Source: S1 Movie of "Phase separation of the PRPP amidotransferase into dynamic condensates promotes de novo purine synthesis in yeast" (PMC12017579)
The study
The authors use budding yeast (Saccharomyces cerevisiae) to study how Ade4, the PRPP amidotransferase that catalyses the first and rate-limiting step of de novo purine synthesis, behaves inside living cells when purine bases such as adenine are present or absent outside.

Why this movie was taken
It is part of the basic description of where Ade4 is in the cell. The cells express Ade4 tagged with the monomeric fluorescent protein mNeonGreen (Ade4-mNG). They were grown in medium with 0.02 mg/mL adenine, then washed with medium lacking adenine at t = 0 min. There is one panel. Magenta is most likely Ade4-mNG in false colour and cyan a transmitted-light image showing cell outlines; the caption does not state the colours. Fluorescence images in the paper are by default maximum projections of 11 z-sections 0.5 µm apart. The printed clock, read as minutes, runs from 3 to 59 over 15 frames, so about 4 min per frame. Scale bar 5 µm.

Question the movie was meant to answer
Does the distribution of Ade4-mNG within the cells change after adenine is removed, and if so, how and when?

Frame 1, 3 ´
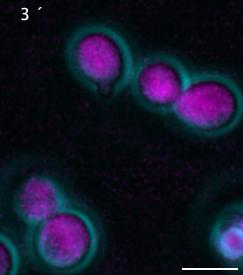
These budding yeast cells still hold Ade4 dispersed through the cytoplasm 3 min after adenine was washed away. Ade4-mNG fills mothers and attached daughters as a smooth haze, with no distinct bright puncta. A dimmer patch in one of the lower cells is probably the vacuole, which would exclude a cytosolic enzyme, though a projection through the cell's depth would blur such gaps. One upper cell carries a small protrusion, probably a young bud, so at least some of these cells were likely growing and dividing when the medium changed.

Ade4 transfers an amide nitrogen from glutamine to PRPP, committing that PRPP to the ten-step route to IMP, from which AMP and GMP are made. From other work, yeast given adenine imports it through the permease Fcy2, and Apt1 joins it to PRPP to make AMP directly. This salvage spares the costly de novo pathway, and purine nucleotides feed back to inhibit Ade4. Without external adenine, the cell must rely on its own synthesis, so demand on Ade4 should rise.

The experiment asks whether that switch also changes how Ade4 is organised in space. The even signal says only that Ade4 is not gathered into visible assemblies; it does not report activity, and small oligomers would look equally diffuse.

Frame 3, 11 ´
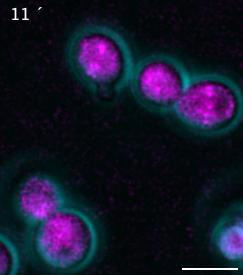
Ade4 is probably starting to gather into assemblies in some cells by 11 min, while most of it stays dispersed. At 7 min the cytoplasm was only slightly grainy; now the upper cell with the protrusion holds a compact bright spot and a broader patch, and its neighbour at the far end of the upper group has several bright patches against darker cytoplasm. The lower pair is mottled without clear puncta, so the response looks uneven between cells. The graininess is weak evidence: in a companion movie, cells mock-washed with adenine-containing medium also turn slightly grainy by this time without forming puncta. The larger patches are more convincing, but need to persist.

Some cells also look brighter overall although the background does not, but cell brightness fluctuates from frame to frame in the mock-washed cells too, so this is not evidence of new Ade4. Quick local enrichment would fit existing Ade4 molecules coming together better than new synthesis, which would brighten the whole cytoplasm. My guess is that, with adenine import stopped, purine nucleotide pools fall and Ade4 self-association becomes favoured; from other work, external adenine raises ATP and inhibits Ade4 through it (PMC6430606). Whether clustered enzyme is more active cannot be read from this signal.

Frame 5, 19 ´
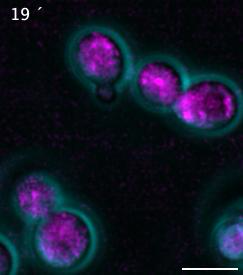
Ade4 is now gathering into local assemblies in several cells, though where they lie changes from one time point to the next. The clearest case is the far cell of the upper group: at 15 min it held many compact puncta through its cytoplasm, but by 19 min these had given way to broader bright patches, mainly at the end facing its neighbour, with a band at the opposite edge, around a dark area that is probably the vacuole. The budded cell also shows several bright spots at 15 min. The larger lower cell formed irregular clumps at 15 min and is mottled again now. Enrichment therefore recurs across cells, strengthening the earlier reading.

No single spot can be followed at 4-min intervals. In a companion movie taken every second, Ade4 puncta shift within one or two seconds, so a new arrangement here need not mean that assemblies dissolved, and movement while the z-stack was taken could smear puncta into patches. The loss of clumps from the larger lower cell could be smearing or true, partial dispersal. Much Ade4 remains dispersed.

The protrusion has rounded and enlarged, supporting its identity as a bud, so this cell is still growing without external adenine. Its weak Ade4 signal may simply reflect its small volume.

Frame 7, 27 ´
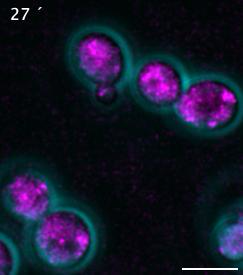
Ade4 assembly has now spread to most of the cells in view, without a settled layout. In the far upper cell, Ade4 condensed at 23 min into many compact puncta, packed into the cytoplasm around the dark, probably vacuolar, region; by 27 min fewer, larger patches remain near the cell edge, with more haze between them. The middle cell has a bright clump at 23 min and a mottled ring of patches by 27. Fusion, partial dissolution or movement during the z-stack could each explain such changes, and 4-min sampling cannot separate them. Because these bodies move within seconds in a companion movie, a second swing from puncta to patches does not by itself show that they dissolve and reform.

The lower pair, mottled earlier, has joined in: the larger cell now has a discrete punctum and a cluster at one side, and the smaller one several bright patches, though it has shifted and may be better focused. A cell at the edge of view also gained bright spots at 23 min. The bud holds a bright Ade4 spot at 23 and 27 min, so daughters can contain assemblies too.

From other work, Ade4 forms reversible bodies in yeast in response to adenine (PMC3566086). In mammalian cells, purine depletion similarly clusters de novo enzymes into purinosomes (PMC6066232), although bodies of transfected enzymes have been argued to be stress aggregates (PMC3566086). Whether the assemblies here recruit other pathway enzymes is not shown.

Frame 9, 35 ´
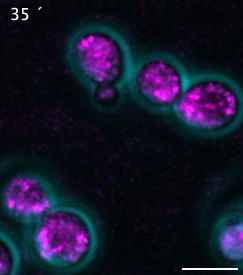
Ade4 remains in assemblies in most cells at 35 min, but their arrangement inside each cell keeps changing. In the larger lower cell, Ade4 was concentrated beside its neighbour at 31 min; by 35 min that region has dimmed and bright clusters lie along both flanks. The smaller lower cell goes from grainy to distinct peripheral puncta around darker gaps, and the far upper cell again shows compact puncta around its probable vacuole after a patchier 31 min. The budded mother has two isolated puncta at its edge near the neck at 31 min, in an otherwise dim zone; by 35 min a tight cluster sits at the end opposite the bud.

Four minutes is ample time for these bodies to cross the cell, since Ade4 puncta visibly shift within a second or two in a companion movie, and a shifting vacuole could push them aside. The changing patterns may therefore reflect movement as much as dissolution and reassembly.

The bud's compact spot was gone by 31 min, leaving haze, but by 35 min it again holds a brighter patch, with about as much Ade4 signal as at 27 min. The spot need not have dissolved: it may have moved, blurred or left through the neck.

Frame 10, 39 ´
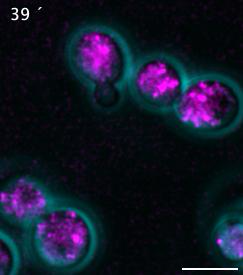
Ade4 assemblies have become more unevenly placed within the upper cells, while the assembled state itself persists. In the far cell, bright bodies now crowd the half facing its neighbour, and the puncta that ringed the far side of the probable vacuole are gone, leaving that end dark. The middle cell has gathered Ade4 into a large clump near their junction, with a dim crescent below it.

Those dim zones most likely reflect a shifted vacuole that excludes Ade4. Cytoplasm drained of enzyme is less likely, because dispersed protein should spread across a yeast cell within seconds and any depletion would be shared by the whole cytoplasm. The bud is now nearly dark too; a vacuole filling it, bodies having left through the neck, or a focus change could explain this, although its outline in transmitted light stays sharp.

The lower pair still holds puncta, including a bright one at the larger cell's flank, and a cell at the edge of view shows bright spots at its periphery. Number and size of assemblies therefore still differ between cells.

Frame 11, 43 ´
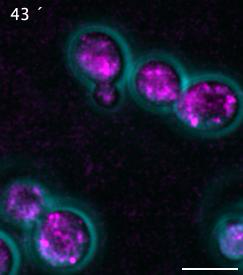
Ade4 stays assembled, but within one interval its bodies have been redistributed in every upper cell. In the far cell, Ade4 puncta again line the periphery around a dim centre, including the end that was empty at 39 min. The middle cell's large clump has given way to several smaller patches with more haze between them. Ade4 in the budded mother is now concentrated beside the neck, and its bud has regained haze and a brighter patch.

Such quick refilling suits mobile bodies moving around a shifting vacuole, perhaps with some exchange with dispersed enzyme; the clump could have loosened or simply spread out. Ade4 may have entered the bud through the neck, but a vacuole or focus change could also reveal it.

The larger lower cell keeps discrete puncta at its edge, while its smaller neighbour looks hazier, so cells still differ.

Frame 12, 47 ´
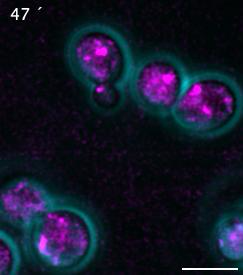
Ade4 is now concentrated in fewer, larger bodies in the upper cells. The budded mother has exchanged its broad enrichment beside the neck for one large body in the opposite half plus smaller puncta. The middle cell has a single prominent body over haze, and the far cell has two, with smaller puncta still along its far edge. Small assemblies may have met and fused, or larger ones grown by taking up Ade4 from smaller ones. Puncta clustered or overlapping in projection would look similar, and the middle cell's clump at 39 min did not last, so this need not be lasting maturation.

In the bud, Ade4 has gone from haze with a patch to one compact spot just beyond the neck, with the rest nearly dark. Assembly within the bud or entry from the mother are both possible.

The larger lower cell has a bright, elongated body at the flank where one lay at 43 min. Since Ade4 puncta shift within seconds in a companion movie, this may be a different body in the same place rather than one that stayed. Its smaller neighbour remains mottled.

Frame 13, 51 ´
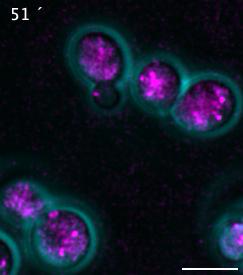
Ade4 stays assembled but has not consolidated: the large bodies of 47 min did not last in place. In the budded mother, Ade4 has lost its dominant body and is now grainy haze, somewhat brighter toward the neck, which suggests at least partial dispersal, although a body that moved during the z-stack would also smear. The middle cell has its Ade4 in an irregular central cluster with a separate punctum, and the far cell has swapped its two bodies near the junction for several puncta at the opposite side and a broad patch. The larger lower cell has lost its flank body and holds discrete puncta elsewhere.

The bud again holds a single compact Ade4 spot, slightly farther from the neck and smaller than at 47 min, in an otherwise almost dark interior. It could be the same body, but puncta this mobile cannot be matched across 4 min, so it does not show how long an assembly lives. Why so little dispersed Ade4 is visible around it is unclear; a vacuole filling most of the bud is one possibility.

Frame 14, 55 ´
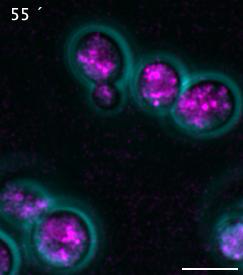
Ade4 remains in the assembled state, with its bodies rearranged rather than more numerous or steadily larger. In the budded mother, the grainy haze of 51 min has resolved into puncta and clumps across mid-cell and toward the neck, so Ade4 either reassembled within 4 min or had been assembled all along and was blurred by motion. The middle cell's central cluster has given way to a patch at one end, a band at the other and a separate punctum beyond it. The far cell now has Ade4 bodies across its middle, while the larger lower cell has gone from discrete puncta to irregular clumps.

The bud has lost its lone spot and regained haze with a patch near the neck. Its Ade4 signal more than doubled overall, so dissolution of that small spot alone seems insufficient; entry from the mother, a moving vacuole or a focus change could contribute.

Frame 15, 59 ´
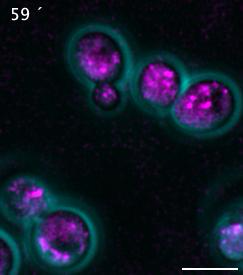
Ade4 is still in assemblies at the last time point, and in the larger lower cell their layout may now reflect the space available. Its clumps beside mid-cell have given way to a bright, curved band along the edge, bordering a dark region that is probably the vacuole. Ade4 bodies may be crowded into the thin cytoplasm between vacuole and cell surface, although one body moving during the z-stack would also draw out a streak. The elongated body in its neighbour has the same ambiguity, and that cell has also shifted.

The far cell has Ade4 bodies around a newly dark end, and the budded mother has fewer bright bodies and more haze. The bud now carries its strongest Ade4 signal so far, as a cluster of several small puncta. It has widened from about 1.3 µm at 7 min to about 2 µm, so the growing daughter is receiving Ade4, and assemblies, while external adenine is absent.

Over the hour, Ade4 went from dispersed to assembled, tentatively by 11 min, clearly in some cells by 15 and in most by 27, then kept rearranging without settling. Falling purine nucleotides remain my guess for the trigger; neither they nor enzyme activity is reported here.

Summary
Ade4 commits PRPP to de novo purine synthesis. From other work, yeast given adenine makes AMP by salvage, its ATP rises, and ATP-linked feedback restrains Ade4 (PMC6430606); removing adenine should shift the burden to de novo synthesis. At 3 min after washout, Ade4-mNG was dispersed through the cytoplasm. Some cells showed possible local enrichment by 11 min, the far upper cell held many compact puncta and the larger lower cell irregular clumps at 15 min, and most cells in view had assemblies by 27 min. Ade4 stayed assembled to 59 min, with haze persisting between the bodies. The bodies changed place, size and number between frames without steadily coarsening. In a companion movie taken every second, Ade4 puncta shift within one or two seconds, so movement is enough to explain much of this; exchange with the dispersed pool is possible but not shown. One bud enlarged throughout, from about 1.3 to 2 µm wide, so at least that cell kept growing without external adenine. Whole-cell brightness did not rise steadily in the larger cells, so existing Ade4 coming together explains the early change better than new synthesis, although bleaching could hide some; from other work, Ade4 is more abundant in cells grown without adenine for a day (PMC6430606). Falling purine nucleotides are my guess for the trigger; the movie reports neither nucleotide levels nor enzyme activity.

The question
Yes: Ade4 goes from dispersed to many cytoplasmic puncta and clumps after adenine removal. The movie answers whether and roughly when clearly, but how only partly. Comparing 3 min with 27 and 39 min shows the change; onset lies around 11–15 min in the earliest cells, and 51 and 59 min show that assemblies persist. The 11 min onset is tentative, because slight graininess also appears in control cells. Four-minute sampling and projection cannot separate movement, fusion and dissolution. There is no frame before the wash here, but the companion movies supply the missing controls. Cells washed with adenine-containing medium and imaged at the same times form no comparable puncta over 59 min, only some graininess and dark, probably vacuolar, gaps, so washing and imaging alone do not cause assembly. A second depletion movie shows the same change. Adding adenine to cells already holding assemblies returns Ade4 to a diffuse state in most of them by about 7 min, whereas water does not, so the assembled state is reversible.

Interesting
1. The growing bud's Ade4 varies: a bright spot at 23 and 27 min, a patch at 35, almost none at 39, one spot at 47 and 51, several puncta and its strongest signal at 59. Ade4 bodies may pass through the neck, or a vacuole or focus may hide them. Confidence is moderate for a net gain as the bud grows, low for the cause of the swings. Fast volumetric imaging with a vacuole dye, plus bleaching the bud, would test this.

2. At 59 min, Ade4 forms a curved band beside a dark, probably vacuolar, region in the larger lower cell. Vacuoles may confine assemblies to thin cytoplasm, or attach them. Confidence is moderate for exclusion, low for attachment. Marking the vacuole membrane and changing vacuole size would distinguish these.

3. Bodies keep rearranging without lasting consolidation. Assemblies may be small and highly mobile, with something limiting their growth. Confidence is high for mobility, given the one-second companion movie, and low for what limits growth. Tracking single puncta in three dimensions would show whether they fuse, and photobleaching them would test exchange with the dispersed pool.

